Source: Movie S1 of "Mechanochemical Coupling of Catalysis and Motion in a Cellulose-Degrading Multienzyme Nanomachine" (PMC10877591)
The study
The authors use high-speed atomic force microscopy (AFM) in liquid to watch single cellulosomes, large complexes of cellulose-degrading enzymes held on a scaffold protein, on isolated, never-dried bacterial cellulose fibres. They track the position and shape of each complex and the state of the fibre around it.

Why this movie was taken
It is the basic real-time record of purified native cellulosomes from the bacterium Clostridium thermocellum on cellulose. No cells or fluorescent markers are present; false colour shows height, dark low and white high. There are two recordings, top (height scale 20 nm) and bottom (22 nm), each with its own clock, apparently h:min:s. The clocks read 00:17:08 to 00:46:47 (top) and 00:01:17 to 00:19:31 (bottom) in the first and last usable frames. Scale bars 400 nm. Outlines mark cellulosomes the authors classed as moving (green) or sitting (red); in the paper, moving means the centre of mass shifted by 20 nm or more.

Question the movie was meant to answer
How do individual cellulosomes behave on a cellulose fibre over time, and does this depend on the local fibre surface?

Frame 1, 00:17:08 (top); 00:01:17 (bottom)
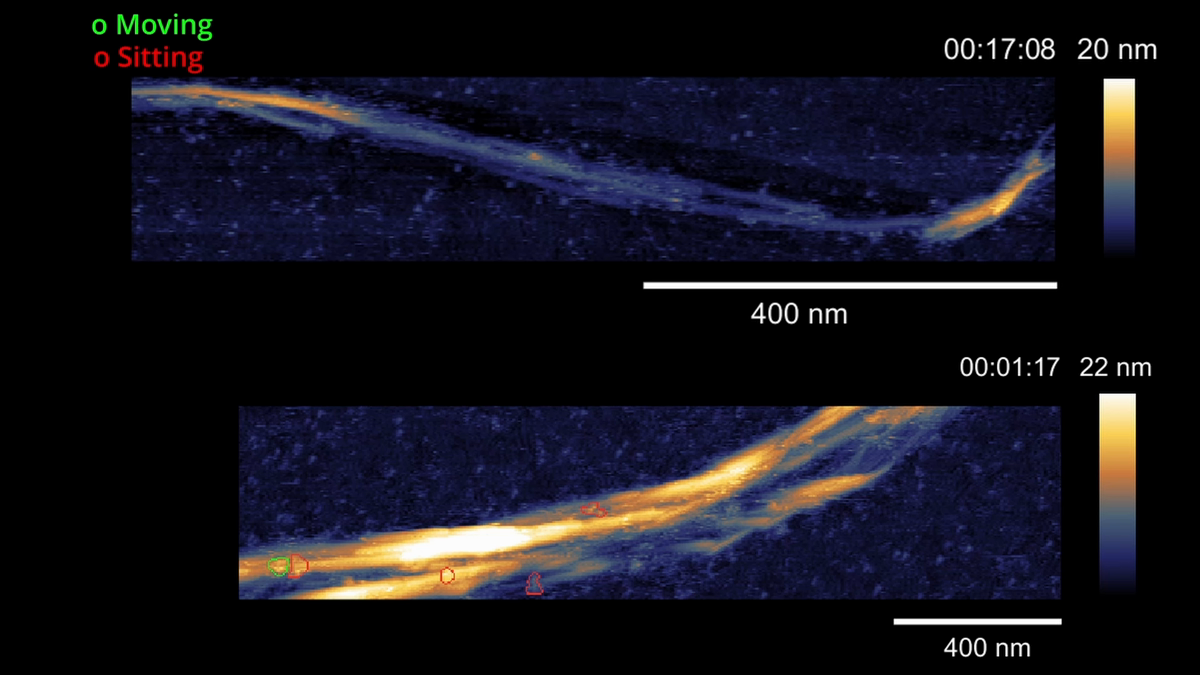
Cellulosomes of *C. thermocellum* carry many enzymes on one flexible scaffoldin, CipA. Dockerins on the enzymes plug into its row of cohesins, and a cellulose-binding module (CBM3a) anchors the complex to crystalline cellulose. From other work, the exo- and endoglucanases then cut chains cooperatively, releasing mainly cellobiose. The substrate here is bundled cellulose microfibrils, so a complex may meet smooth crystalline faces, loose strands, edges and clefts. The experiment asks whether a bound complex stays put, reshapes or relocates, and whether the local surface decides which.

The lower fibre already carries bound cellulosomes: five are outlined, four classed as sitting and one as moving. The moving one lies beside a sitting neighbour on the main bundle, so their behaviour can differ within tens of nanometres; the label comes from tracking, since one frame cannot show movement. The other sitting complexes lie along bundle margins or on lower, looser cellulose. This bundle reaches the 22 nm ceiling in places and frays into thin strands elsewhere.

The upper fibre has no outlined complexes yet. Its middle is thin and split into strands, between taller segments. With its clock already at 17 min, that thinning could be earlier digestion or native architecture; this frame cannot distinguish them.

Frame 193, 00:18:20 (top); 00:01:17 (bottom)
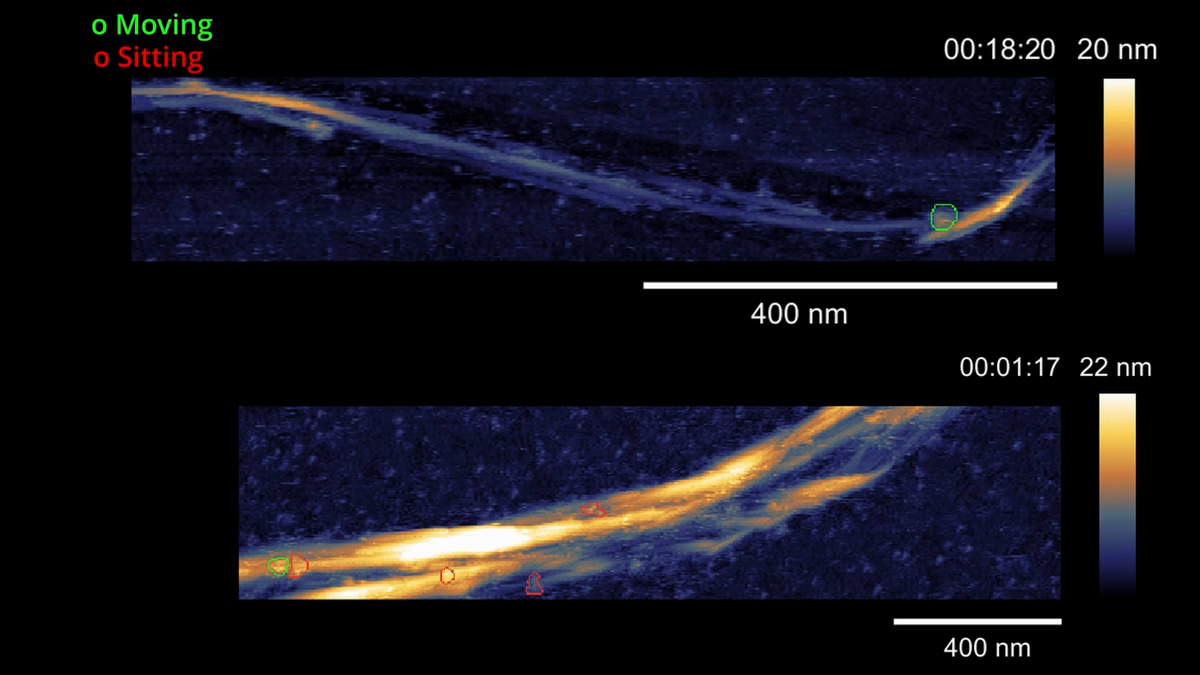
Individual cellulosomes on the upper fibre now show both behaviours. One moving complex sits on the thin middle stretch at 17:19, creeps at most about 10 nm between scans, then covers roughly half of its total 55 nm or so along the fibre between 17:52 and 18:03. It goes from compact to lobed to broad and low, as expected if flexible linkers let the enzymes spread and rebind while other contacts hold. Diffusive re-gripping is probable, though processive cutting or a push from the tip could contribute. It is no longer outlined from 18:09, so it may have detached or flattened.

The sitting complex on the short side strand also changes outline but shifts only about 10 nm; it persists at 18:20, though unoutlined. A second moving complex appears on the tall segment at 17:58, stretched along it, becomes compact and by 18:20 has gone about 45 nm to the segment's end, beside its junction with the thin strand. At about 2 nm per second, cutting, re-gripping or tip pushing could each explain it.

The outer part of that tall segment is already about a fifth lower than at 17:08, probably an early loss of cellulose, and its thinning begins before the second complex is seen. The thin middle shows no clear loss. The lower recording is paused at 01:17, so its stillness is not evidence.

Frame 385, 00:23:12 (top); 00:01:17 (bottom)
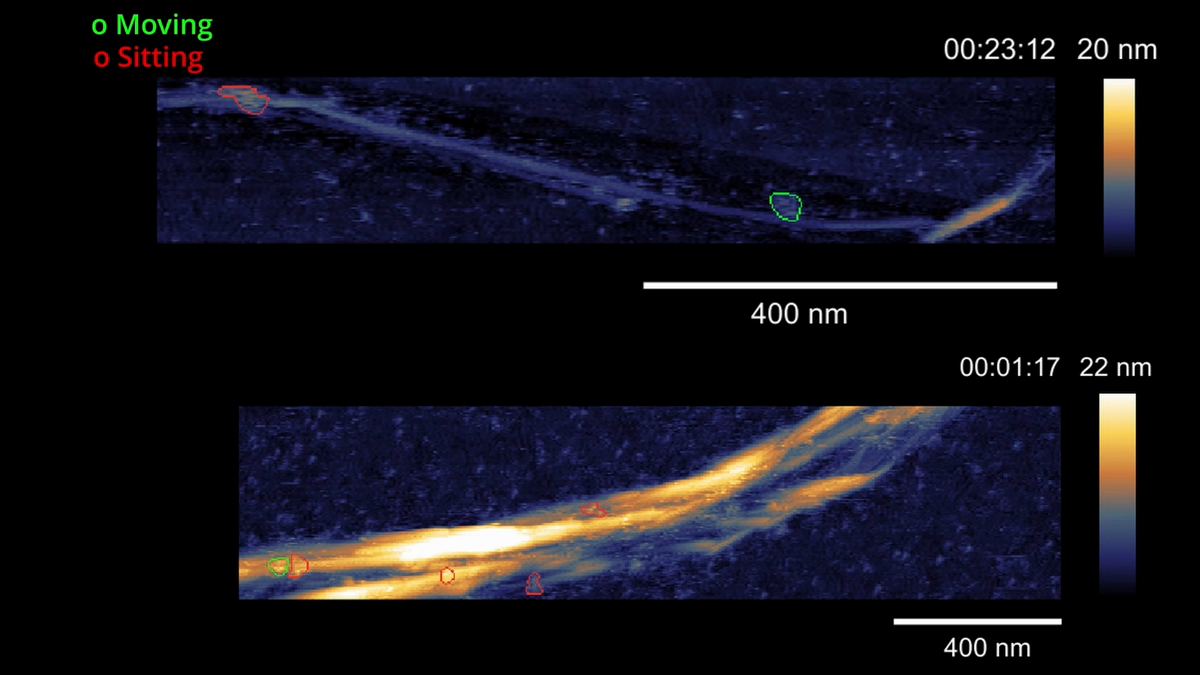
The upper fibre is now losing cellulose, most of it from its tall parts. The short side strand and its sitting complex fade between 18:42 and 18:53. The tall segment beside them then falls gradually, from about 11 nm at 18:53 to 9 nm at 21:16 and 6 nm at 22:55, its outer end lowest first, and the opposite tall segment drops from about 12 to 9.5 nm. Such a graded decline across many scans fits continued hydrolysis better than one sweep of the tip. In earlier work the tip did carry off fibrils that cellulosomes had loosened, but moved none without active enzymes (PMC8576811).

Several complexes meanwhile bind the thin stretch together. From 19:48 a sitting one holds within roughly 10 nm until 20:53, while a neighbour some 35 nm away stretches, contracts and shifts about 40 nm along the strand by 20:33, if tracked correctly. Others appear briefly on the tall segments. The complex at the junction shrinks almost in place until 18:48 and is gone by 18:53, consistent with detachment.

New complexes are outlined after the fibre has thinned. On the lowered segment, a sitting one reaches out a lobe in a new direction between 23:01 and 23:12 while its body stays, suggesting enzymes search around an anchored scaffold.

The lower recording remains paused.

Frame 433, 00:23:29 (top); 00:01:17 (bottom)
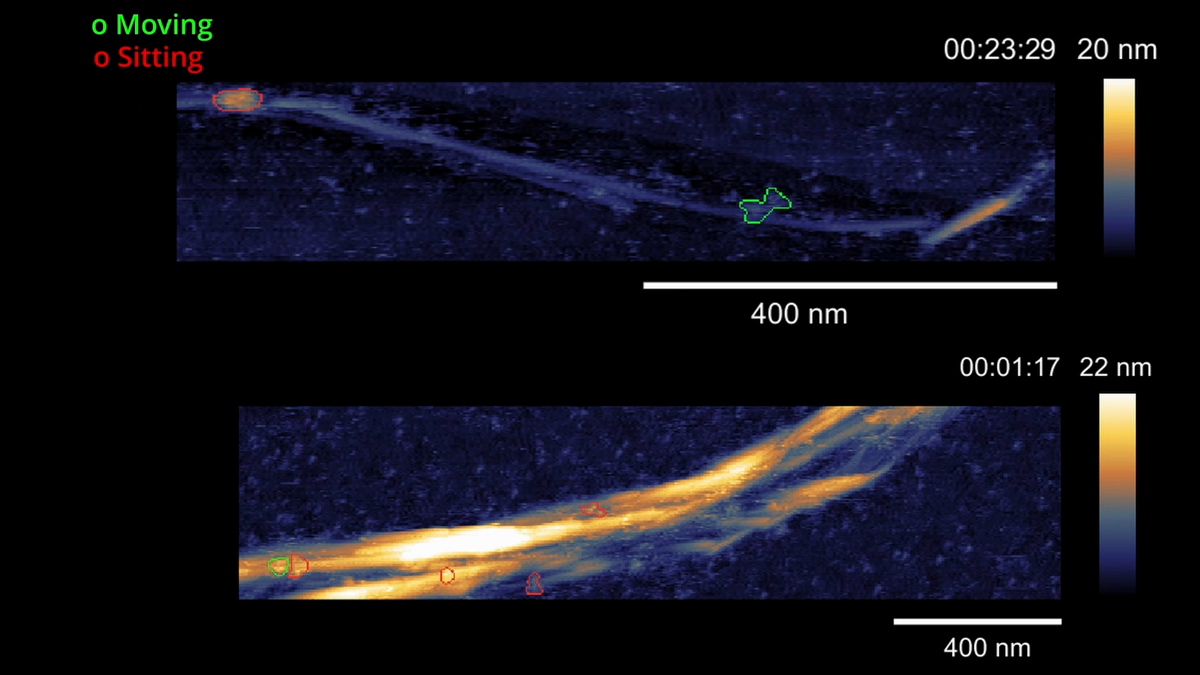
Both upper cellulosomes keep contact with cellulose while changing shape, but only one relocates. The sitting complex pulls in the lobe it had extended at 23:12 and is compact by 23:18, so that reach was brief and reversible, supporting enzymes swinging around an anchored scaffold. By 23:24 it is both taller and wider, and by 23:29 it is stretched along the fibre, with its centre only about 10 nm from where it started. Folding alone should trade width for height, so it may have gained a second complex or lifted loosened cellulose, though the tip may also have traced a soft, mobile assembly poorly before.

The moving complex on the thin stretch creeps about 5 nm per scan while flattening into an elongated form by 23:24, then shifts a further 10–15 nm along the fibre by 23:29, becoming lobed; its total is a little over 20 nm. Spreading before the larger step fits release and re-gripping at new contacts, but diffusion or tip pushing remains possible.

The fibre shows no clear further loss in these 17 s. The lower recording is still paused.

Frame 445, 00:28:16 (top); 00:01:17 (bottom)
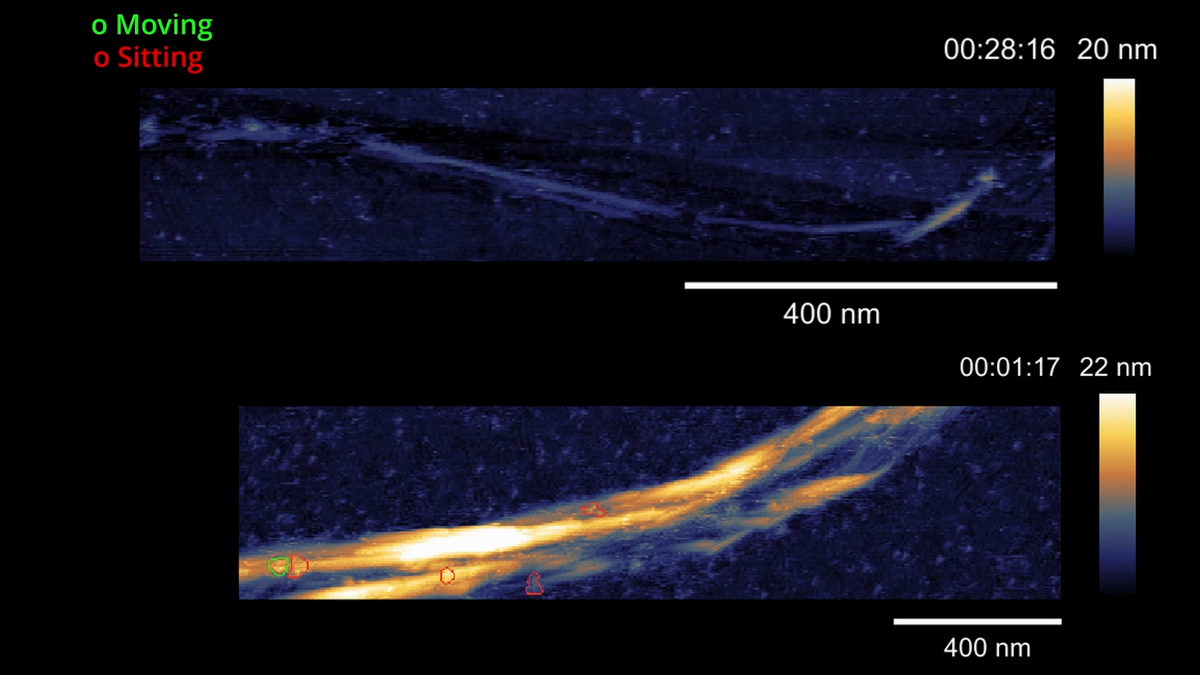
The upper fibre has gone from thinning to breaking up, after nearly five minutes of further exposure. The segment that carried the sitting complex is now a low, patchy row of fragments, separated from the thin stretch at its bend; it has fallen from about 6.5 to 3.5 nm. A second gap of roughly 20–30 nm interrupts the thin stretch, several tens of nanometres from where the moving complex was last outlined. The opposite tall segment has dropped from about 9.5 to 7 nm, and its outer part looks interrupted.

The thin middle keeps nearly its earlier height beside both breaks, so cellulose is being lost at particular places rather than evenly along the fibre. That pattern fits earlier work, in which native cellulosomes made local cuts through fibrils that fragmented bacterial cellulose, whereas the same enzymes freed from the scaffold thinned it lengthwise (PMC8576811). Heavy loss where a complex sat would fit such anchored digestion, but the tip could have dislodged weakened microfibrils, and the intermediate steps are not shown.

Neither cellulosome is outlined now. The tall sitting body is gone; a small low bump remains near its former site, which could be a remnant, another complex or cellulose debris. The lower recording is still paused.

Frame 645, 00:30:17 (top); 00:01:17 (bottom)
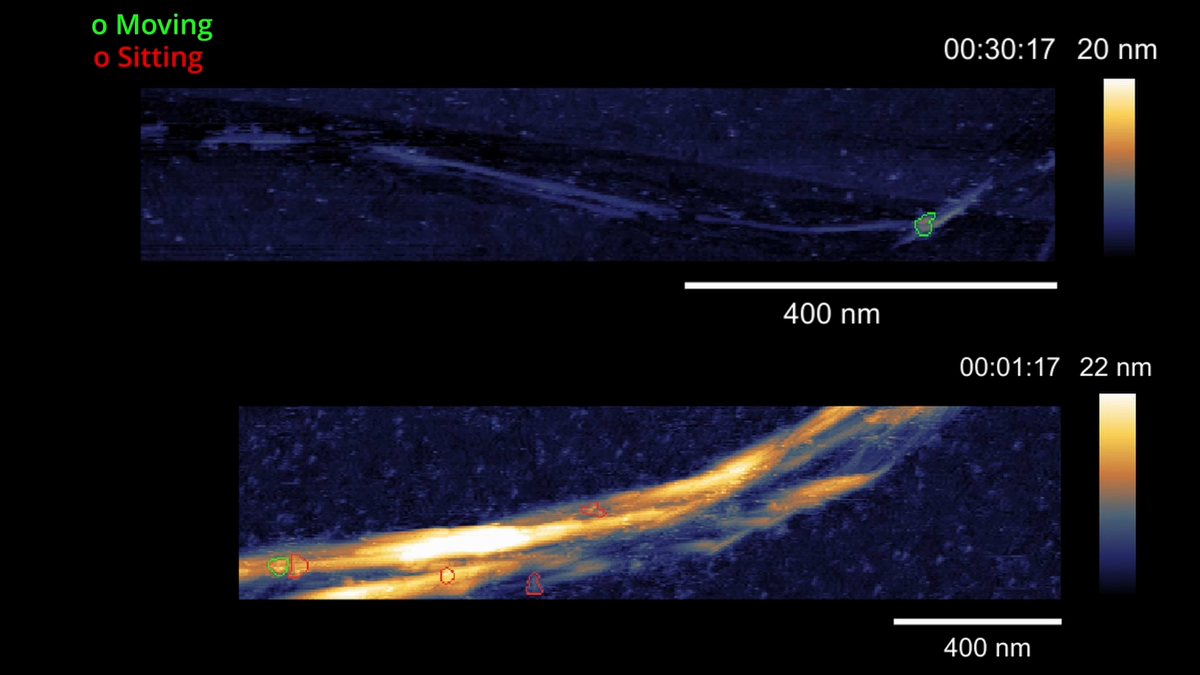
Cellulosomes on the thin upper stretch now differ clearly in mobility. One moving complex, first outlined at 28:37, travels about 110 nm along the strand toward the fragmented end in 36 s. It covers 25–35 nm per scan until 28:58, roughly 3.5–4.5 nm per second, then slows to under 2 nm per second by 29:13. That speed is within the range of processive cellulases, but the trip is nearly three times the mean run measured for one, TrCel7A, about 39 nm (PMC8390518). The strand also keeps its height behind it. Diffusion with re-gripping therefore fits at least as well as cutting, and the tip could push it. It is not outlined at 29:20. Two sitting complexes appear at 29:06, beside the gap and near the opposite junction, but both are gone by 29:20, too soon to show what holds them.

On the opposite segment, another moving complex shifts roughly 30 nm toward the junction between 29:41 and 30:02, then nearly stops. It is tall until 30:02 and lower by 30:17, perhaps spreading or losing material. The segment itself has fallen from about 7 to 5 nm since 28:16, and was already thinning before this complex appeared. Its outer part now looks continuous, so the earlier interruption was probably not a lasting break.

The lower recording remains paused.

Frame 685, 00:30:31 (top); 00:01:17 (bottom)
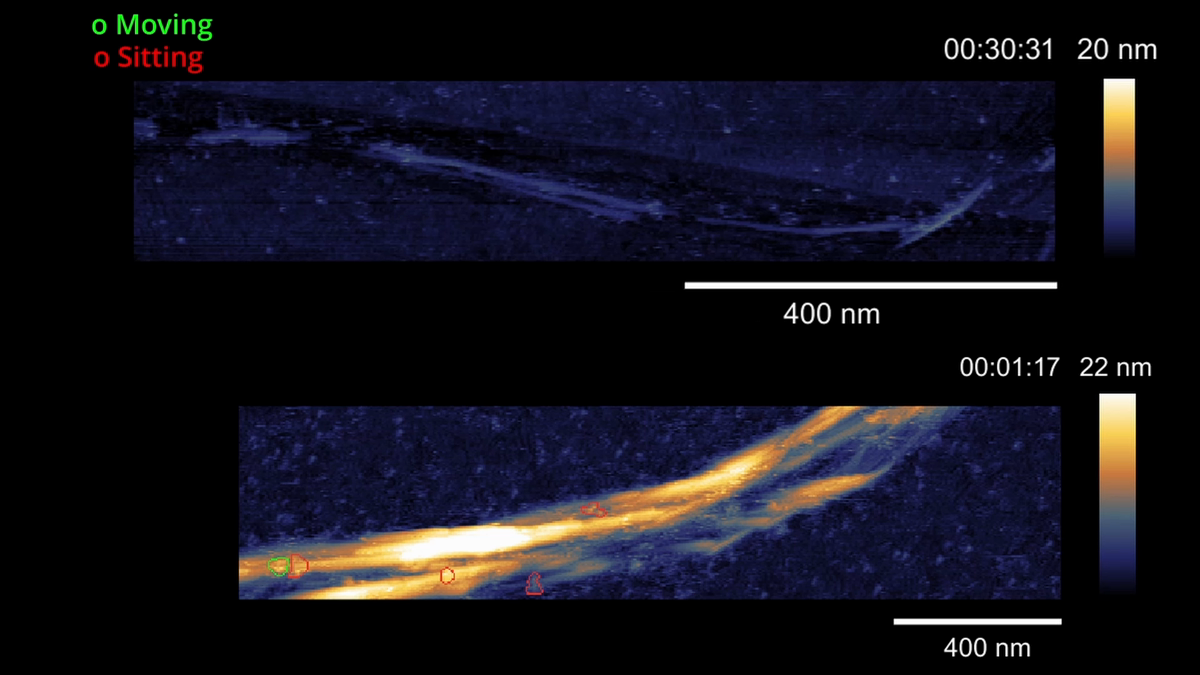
The moving cellulosome at the junction spreads along the cellulose and is then lost from view within about 14 s. At 30:17 it is a compact body about 20–25 nm across with a small lobe pointing along the opposite segment. By 30:24 it is low and drawn out to roughly 45 nm along that segment, with its centre nearly unchanged. This supports the earlier suggestion that it was spreading: the flexible CipA scaffoldin probably lets enzymes on both sides grip the same strand.

By 30:31 no raised body remains on the segment or the neighbouring thin strand, so the complex probably detached. It could instead have flattened until it is indistinguishable from the fibre, or been dragged off by the tip. Stretching before loss could mean that it was held by many weak contacts, but one case cannot show that.

The segment it left is still continuous but about 1 nm lower, near 4.7 nm, than at 29:20, just before the complex was first seen. The visit may therefore have been productive. The same segment was thinning beforehand, however, and other enzymes or the tip could have caused the loss, so it cannot be assigned to this complex. The gaps elsewhere show no clear change. The lower recording is still paused.

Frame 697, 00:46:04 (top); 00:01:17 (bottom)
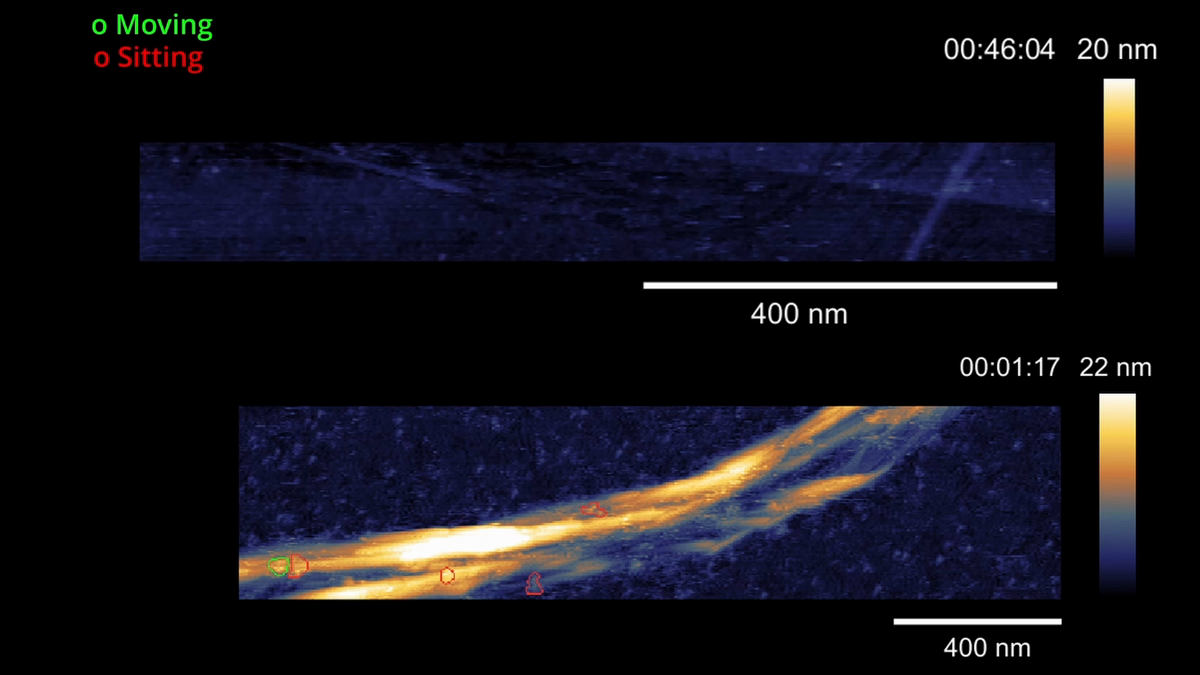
The upper fibre has largely disappeared after another 15.5 min, leaving a low remnant instead of a connected network. The thin stretch next to the former fragments is reduced to a faint piece of roughly 180 nm, which still ends near the earlier gap. The strand beyond that gap and the opposite segment, about 5 nm tall at 30:31, are gone. A shadow-like, slightly lower trace in the surface keeps their outline. The straight strand that now crosses the opposite side is a different one: it already showed at the edge of the view beside the opposite segment at 28:16–30:31, and enters because the scan window has moved.

Sustained hydrolysis probably explains the loss: each break exposes new chain ends for exoglucanases, and thinner bundles have fewer microfibrils to remove. The straight strand still resolves clearly, so poor imaging alone is unlikely. Its survival close by shows that attack was uneven, perhaps because few complexes bound it. Fragments floating or being swept away could add to the loss, and the intermediate steps are not shown.

No cellulosome is outlined in this one scan. The lower recording is still paused.

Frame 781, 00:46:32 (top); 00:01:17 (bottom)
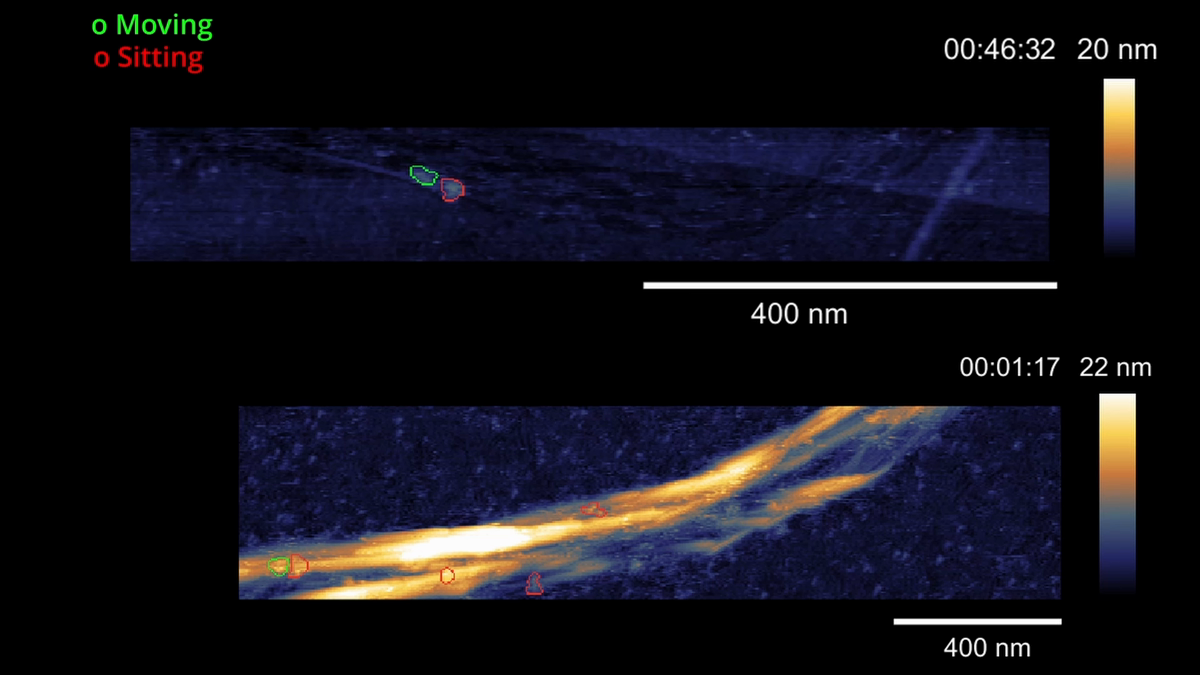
Cellulosomes still bind the nearly digested upper fibre, and two now occupy the end of its faint remnant strand. A complex appears there at 46:09, probably from solution. From 46:15 to 46:27 the one tracked as moving shifts roughly 30 nm inward along the strand, then nearly stops and stretches along it.

That averages 2–3 nm per second, within the range known from other work for processive cellulases (about 3 nm per second for TrCel7A, PMC8390518), and its direction is the one expected of an enzyme cutting inward from a free end. Short diffusive steps or tip pushing fit as well, and no shortening of the strand is resolved.

The sitting complex appears at the vacated end at 46:21, stays within a few nanometres and becomes taller. It could be a second arrival, or one assembly may have separated into two, so identities are uncertain. Exposed chain ends there probably favour binding. The lower recording is still paused.

